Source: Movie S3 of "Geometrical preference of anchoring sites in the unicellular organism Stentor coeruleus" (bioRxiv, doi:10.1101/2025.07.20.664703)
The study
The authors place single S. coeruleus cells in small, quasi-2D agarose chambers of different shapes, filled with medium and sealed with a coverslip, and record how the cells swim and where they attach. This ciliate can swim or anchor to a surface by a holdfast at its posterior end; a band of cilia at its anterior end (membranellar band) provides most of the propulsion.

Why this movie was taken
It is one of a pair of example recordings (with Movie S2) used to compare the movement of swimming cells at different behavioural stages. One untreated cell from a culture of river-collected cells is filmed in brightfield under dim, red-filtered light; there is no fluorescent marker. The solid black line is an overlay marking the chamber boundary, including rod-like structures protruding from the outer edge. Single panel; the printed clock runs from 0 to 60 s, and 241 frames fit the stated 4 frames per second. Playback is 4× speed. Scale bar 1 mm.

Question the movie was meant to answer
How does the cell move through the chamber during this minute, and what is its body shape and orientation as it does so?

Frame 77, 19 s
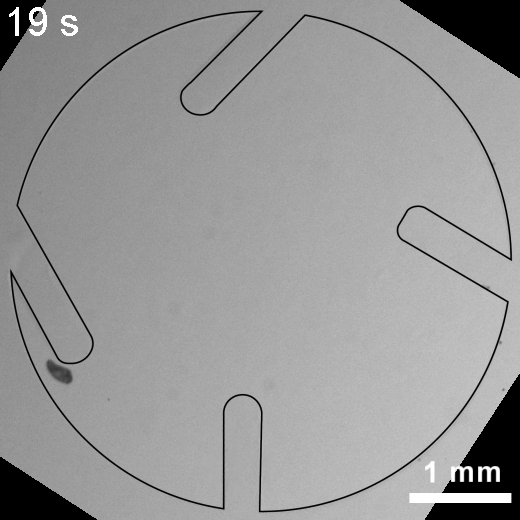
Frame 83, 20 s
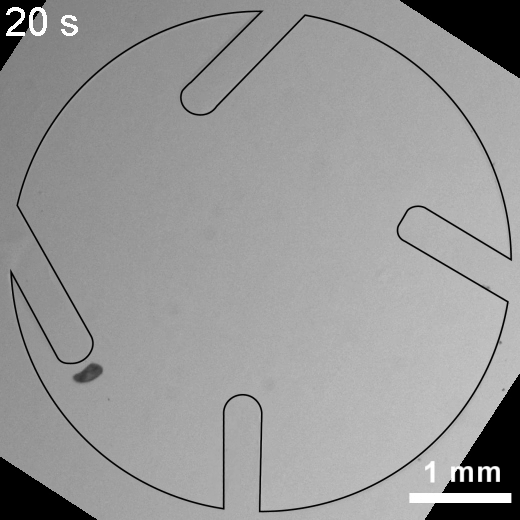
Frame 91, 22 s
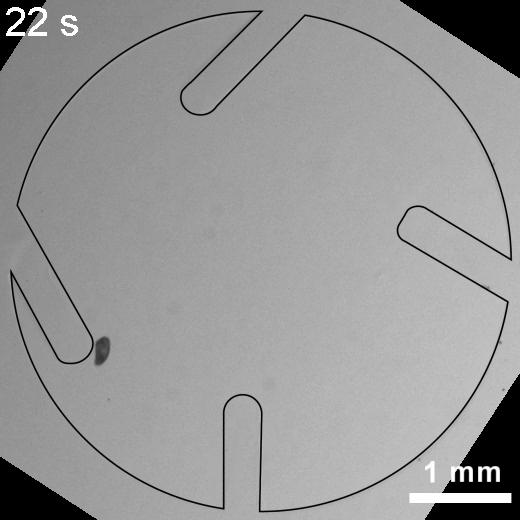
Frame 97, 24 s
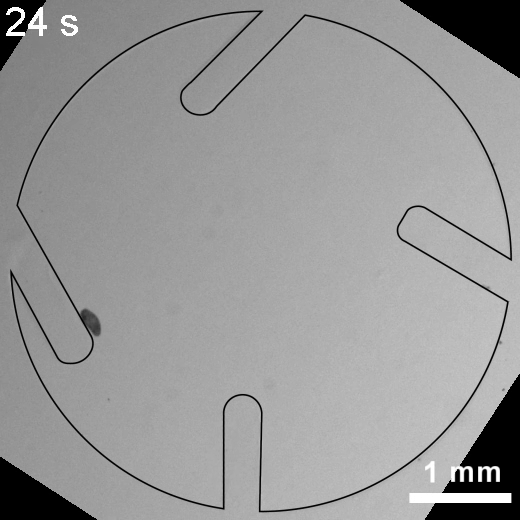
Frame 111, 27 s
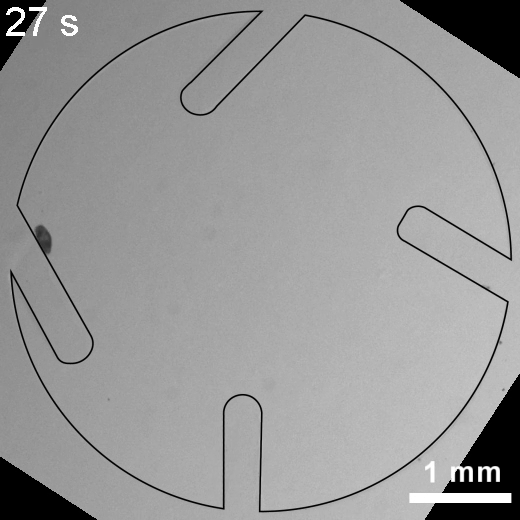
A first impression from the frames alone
A non-rolling, lopsided cell hugs a convex rod tip with one flank facing it throughout. Seen: the cell rounds the tip through roughly 160 degrees, then runs along the straight face. Its broad, obliquely cut end leads and its flatter or hollow flank stays on the agarose side. It does the same at the second rod tip (about frames 172-193). Known: a freely swimming Stentor normally rotates about its long axis, which averages out a sideways bias. A convex surface cannot simply push a swimmer around itself. Inference: a cell that has stopped rolling, with its tilted oral end toward the wall, would steer continuously into the surface and be limited by contact. Cell shape would then act as a wall-tracking device. Near-wall flow or active ciliary steering could also produce the path.

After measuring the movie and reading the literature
Non-rolling lopsided Stentor follows two rod tips
In one filmed Stentor, a shortened, lopsided cell that is not spinning about its long axis rounds two rod tips with its hollow side toward the rod, which is the wall-following behaviour the authors themselves describe from this movie.

Against the idea first: after rounding the second rod tip the cell, still not rolling and still mostly hollow toward the rod (9 of 10 clear frames of 194-205), swims straight for 0.75 mm over frames 195-203, turning only 2 degrees per mm. A lopsided cell under a fixed turning torque should have curved back. The movie also cannot show which flank is ventral, the flow, or how the cilia beat, so cause is untested here.

What is seen, in one cell, is what the first reader saw. Heading turns 156 degrees round the first tip (frames 77-98) and 162 degrees round the second (171-194), with the concave flank toward the rod in 22/22 and 24/24 frames. Because the drawn boundary cuts into the outline, I recounted only frames clear of it: 18/18 around the first tip (73-98), but only 7/7 at the second, where most frames overlap the line. Rolling was tested by correlating the cell's interior in its own frame. In steady-swimming Movie S2 the correlation collapses and returns every 6-7 frames, one roll in about 1.5-1.8 s; at both tips here it drifts from 0.95-0.98 to 0.84 over eight frames with no return.

'Hugs throughout' is too strong. The first tip is rounded at up to 66 um from the drawn line, turning 205 degrees per mm there; the second rod is left; and at frames 218-225 the cell goes end-on, reverses and follows the wall on its other side, concave flank again inward, 18/18.

Other movies: S8 rounds a convex shoulder with its concave side inward (16/16 frames, mostly under 1 px); S9 does not keep one side; roll is not testable in either.

The best explanation is the authors': without rolling, a tilted oral plane gives a torque toward the wall. I put it at about 65% for these turns, with stalled or altered cilia near the wall the main rival.

The paper already states the observation, "moving along even rod-like structures without rotation", citing this movie. It plots this track (Fig. 3C; Fig. S4), shows tilted cells against walls (Fig. S6), another cell rounding a rod tip (Fig. S9C) and a flat-wall model (Fig. 5); cells without the membranellar band did not wall-follow for 5 s (Fig. S7). The nearest other paper opened, PMC6284593, gives a related torque from stalled cilia.

Left as new are two single events in one cell: the straight departure and the change of wall side. I score this low.

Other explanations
(a) Active ciliary steering, or stalling of wall-touching cilia as proposed for Paramecium/Tetrahymena: about 25%, may act with shape. For: turning is strong near rod 1 and nearly nil after leaving rod 2 with similar sign of shape. Against: tip 1 is rounded across a gap of up to 66 um. Needs ciliary imaging, which cannot be done here. (b) Near-wall flow alone: about 5%; the paper's symmetric swimmer is deflected away. Needs tracer beads. (c) Confinement by floor and coverslip suppresses rolling: unlikely as sole cause, since the S2 cell rolls in the same chamber design. (d) Overlay or segmentation artefact: tested by dropping frames near the line; the sign holds (18/18, 7/7, 18/18), so under 3% for tip 1, less secure for tip 2. (e) Rolling aliased at 4 frames/s: would need a period close to the frame interval; S2 rolls at a resolvable 1.5-1.8 s; under 3%.

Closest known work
Nearest: source preprint 10.1101/2025.07.20.664703 (opened): same movie, observation and mechanism. PMC6284593 (opened, passages): Paramecium and Tetrahymena slide because wall-touching cilia stall, giving nose-down torque; same torque idea, different source of asymmetry. PMC9663998 (opened, passages): earlier S. coeruleus anchoring work by the same group; no non-rolling wall following found in passages read. PMC10206458 (search summary only): Paramecium scattering at pillars. Left as new: only the straight departure from rod 2 without rolling and the retained concave-side contact after reversal, one event each in one cell.

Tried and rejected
Front-minus-rear width and heading when the cell is nearly still: heading flips by 180 deg, so corner-dwell frames were dropped. Wall side in the narrow corner flips between walls; not used. Contact versus hovering: the overlay covers part of the cell, so gaps are uncertain by a few px. Roll test in S8/S9: correlations stay 0.92-0.99, but with a 12-px cell and no positive control this does not count. Bow in S8/S9 is mostly under 1 px; sign only, weak. Pigment stripes and oral opening not resolved.

